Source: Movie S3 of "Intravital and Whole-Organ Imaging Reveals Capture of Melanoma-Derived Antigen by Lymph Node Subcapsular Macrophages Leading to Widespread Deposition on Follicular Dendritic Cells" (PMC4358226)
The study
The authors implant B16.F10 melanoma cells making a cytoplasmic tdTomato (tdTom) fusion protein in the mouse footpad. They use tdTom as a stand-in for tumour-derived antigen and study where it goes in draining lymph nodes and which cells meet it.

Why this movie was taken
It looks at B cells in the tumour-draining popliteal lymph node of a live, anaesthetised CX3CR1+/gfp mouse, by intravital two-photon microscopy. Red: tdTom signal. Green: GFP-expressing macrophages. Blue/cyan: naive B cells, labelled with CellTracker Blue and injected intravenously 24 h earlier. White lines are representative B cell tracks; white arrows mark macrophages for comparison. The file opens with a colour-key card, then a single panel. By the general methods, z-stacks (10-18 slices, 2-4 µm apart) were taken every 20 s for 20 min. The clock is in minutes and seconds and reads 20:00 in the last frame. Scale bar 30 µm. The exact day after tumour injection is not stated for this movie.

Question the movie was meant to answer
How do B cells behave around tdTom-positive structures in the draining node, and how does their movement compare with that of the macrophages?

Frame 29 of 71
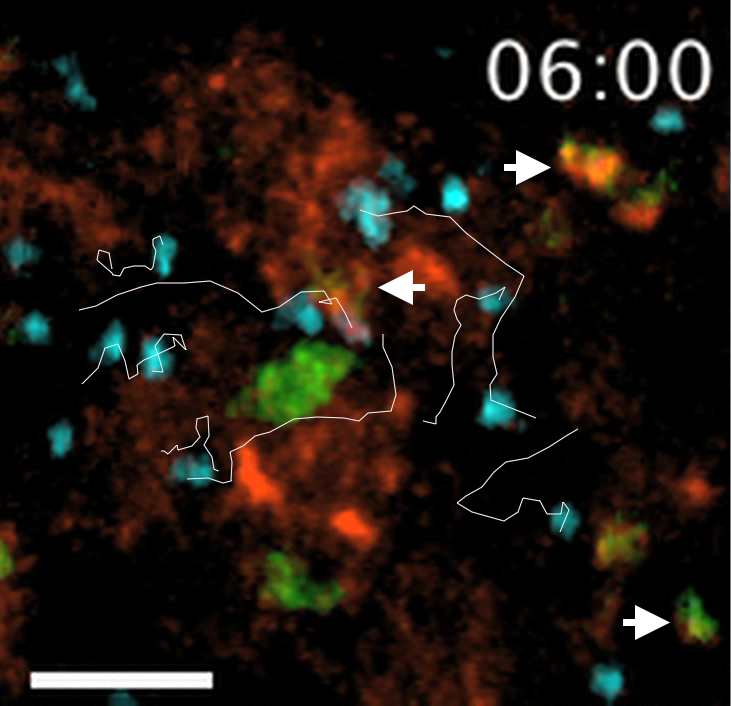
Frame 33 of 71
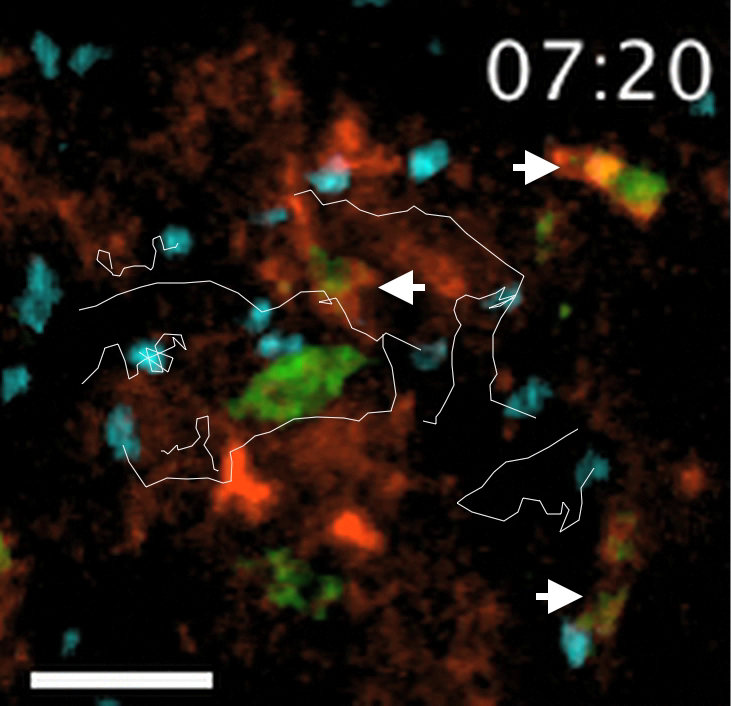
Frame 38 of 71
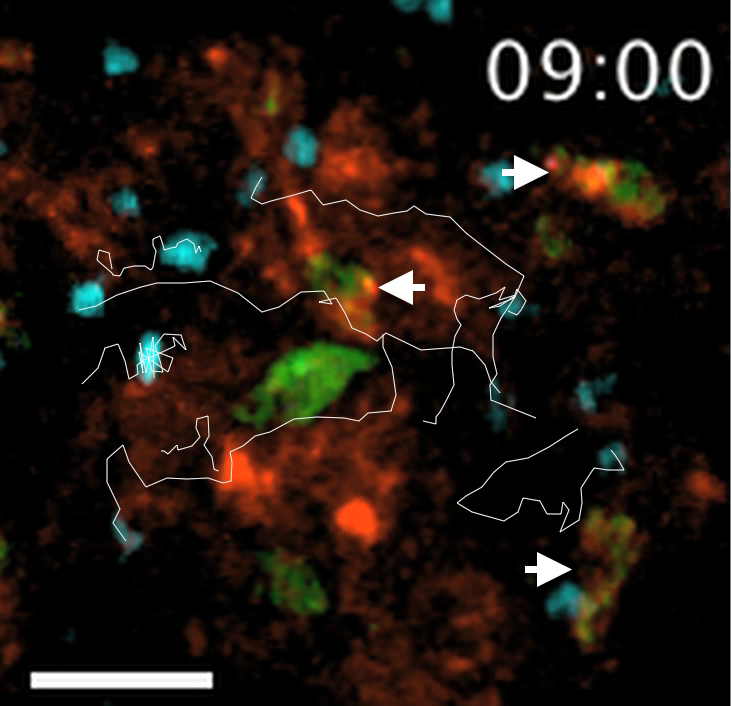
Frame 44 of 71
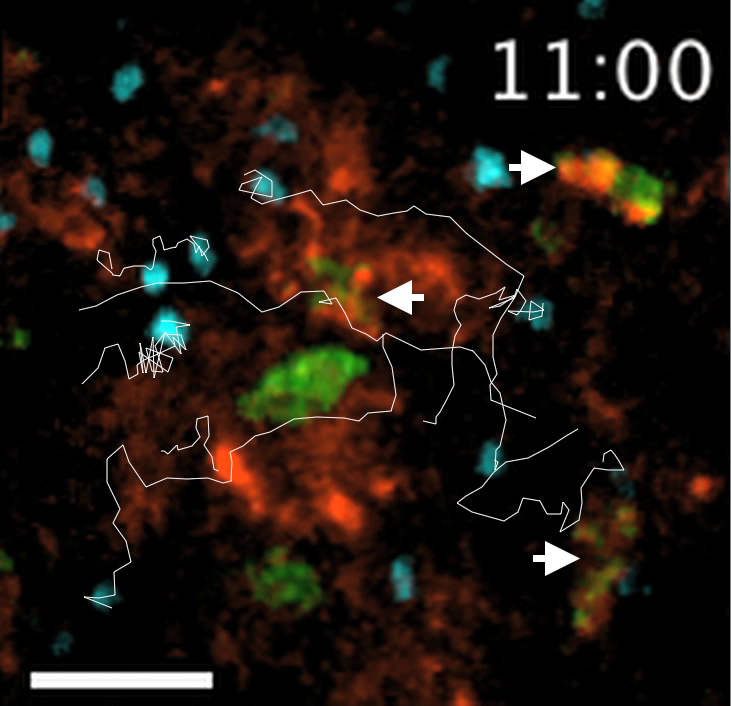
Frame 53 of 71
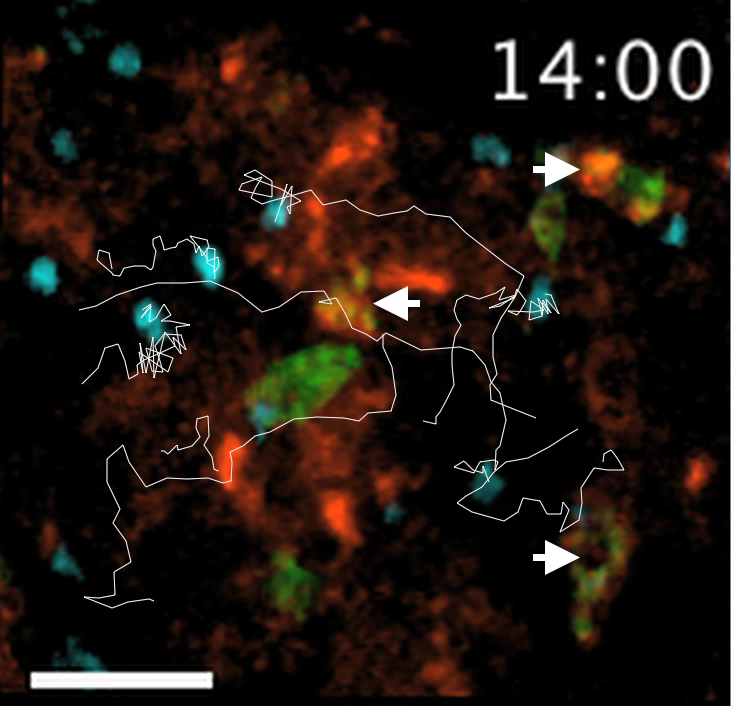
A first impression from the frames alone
Early fast B cell search gives way to confined hovering at several separate sites. Frames show long paths in the first 6-7 min. Most surviving tracks then fold into tight knots, with and without a visible GFP-positive or tdTom-positive neighbour, while some untracked B cells still run. Random stop-and-go walking would not be expected to slow several cells within the same few minutes. Inference: unlabelled stromal niches, a local stop signal, or loss of temperature, perfusion or viability under imaging. The tdTom haze dims and two edge macrophages dwindle around 5-7 min, so a depth shift or selective loss of fast cells is a serious alternative.

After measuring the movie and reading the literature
B cells slow partway through one recording
In one 20-minute film of a mouse lymph node, the labelled B cells on average move about a third more slowly after the first four minutes and a minority settle in place, but the cause is unknown, the imaged layer may have shifted, and the only other B cell film shows no such slowing.

Limits first: one field, 2D projection, no z or temperature record, no tumour-free control, and no repeat (0 of 1 testable movies). The cause therefore cannot be told.

Naive B cells normally wander through follicles at several micrometres per minute, with pauses. The first reader saw long tracks fold into knots and asked whether B cells stop together.

A slowing is there. Tracked B cells average about 7 um/min for 4 min, then about 5. With one value per track, 23 early against 53 late tracks differ by 1.44 um/min, and the sign holds at three link limits. Positions also persist longer when no linking is used. Constant-speed simulation excludes falling cell number as the source. Of tracks spanning 4 min, 7 of 8 slowed, or 8 of 11 and 2 of 3 at other limits, but windowed paired tests are not significant.

The stronger wording fails. Confined tracks are a minority: 2 of 15, 3 of 13, then 7 of 16, and at the strictest limit 4 of 12, 5 of 11, 6 of 12. The change begins near 4 min and eases at 16-18 min, when 5 of 7 tracks speed up. Some cells still run late. Two settled cells are convincing, but their zigzag looks like outline jitter.

I first favoured a depth shift, because edge and top-left macrophages vanish while central ones stay. The test was mixed: only 1 of 7 mid-movie macrophage objects is new, and the tdTom pattern is as similar across the step at frame 28 (0.84) as across a later pair. A small shift remains possible. Environmental slowing is equally untested, though oxygen, flow and temperature are known to matter. Chance in 15-20 cells is a serious rival. A local stop signal is least favoured: speed does not depend consistently on macrophage or tdTom proximity, and cells away from the knots slow too; stroma is unlabelled.

Movie S4 shows flat or slightly rising speed, with 24 of 54 tracks slowing at 4 min, but is a perspective rendering.

The paper reports occasional arrests and pooled robust motility of 8.46 um/min, no significant slowing, and no time course. Another popliteal study gives 7.9 um/min. What remains new is a fall in mean speed within one movie; I found no earlier report in the searches made. It is a caution about reading drawn tracks, not evidence of a new signal. Raw stacks and temperature logs would decide.

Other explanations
(a) Real environmental loss of motility (temperature, oxygen, flow, light): about 25%. For: also away from knots, and 7 of 8 followed cells slowed; such factors are known to matter. Against: partial recovery, fast cells persist, S4 does not slow; nothing was logged. Untestable here.
(b) Chance in one small field of 15-20 cells: about 25%. For: 0 of 1 repeats; paired tests not significant; confinement and entrant effects depend on link gate. Against: step, per-track and link-free measures agree.
(c) Local stop signal, stromal niche or antigen: about 5%. Against: speed near or far from GFP 7.1 and 6.9, then 5.6 and 5.1, then 5.5 and 4.6; in or out of red differs only at 4-10 min (4.9 and 6.4; later 4.7 and 4.9). That one red window is the only support. Stroma is unlabelled, so not tested.
(d) Survivor bias alone: about 5%. It helps explain the look of the drawn lines, since slow cells linger, but not individual cells slowing. The entrant test that would exclude it is gate-dependent.

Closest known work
Nearest, opened: PMC4358226 (source): brief arrests of some B cells and pooled speed. New here: only a time-dependent fall in mean speed in its Movie S3.
PMC4431811 (passages opened): motility depends on oxygenation, blood flow and temperature, and slow cells linger while fast ones leave. Same bias; T cells, no slowing within a B cell recording.
PMC6423744 (passages opened): T cells are very slow below 5 mmHg oxygen and recover with oxygen; marrow and lung tumours.
PMC9627044 (passages opened): popliteal follicle B cells 7.9 +/- 4.7 um/min, like our early speed; no time course in the passages seen.
PMC5747518 (abstract opening only, a check, not opened): calcium-linked spontaneous T cell pauses.

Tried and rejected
Repeated frames or clock jumps: none. Lateral drift: too small. Cell density fooling the tracker: rejected by simulation, though it under-reads fast cells, 9 read as 7.6. Bleaching as cause of macrophage loss: rejected. Large depth shift: my first favourite, weakened by a check. Extracting paths from drawn lines: only fragments, dropped. Macrophage or tdTom proximity: inconsistent. First Movie S4 pass had double detections and near-duplicate first frames; redone. S4 is a perspective 3D render with lower measured speed (about 4.5 um/min), so a weak negative.

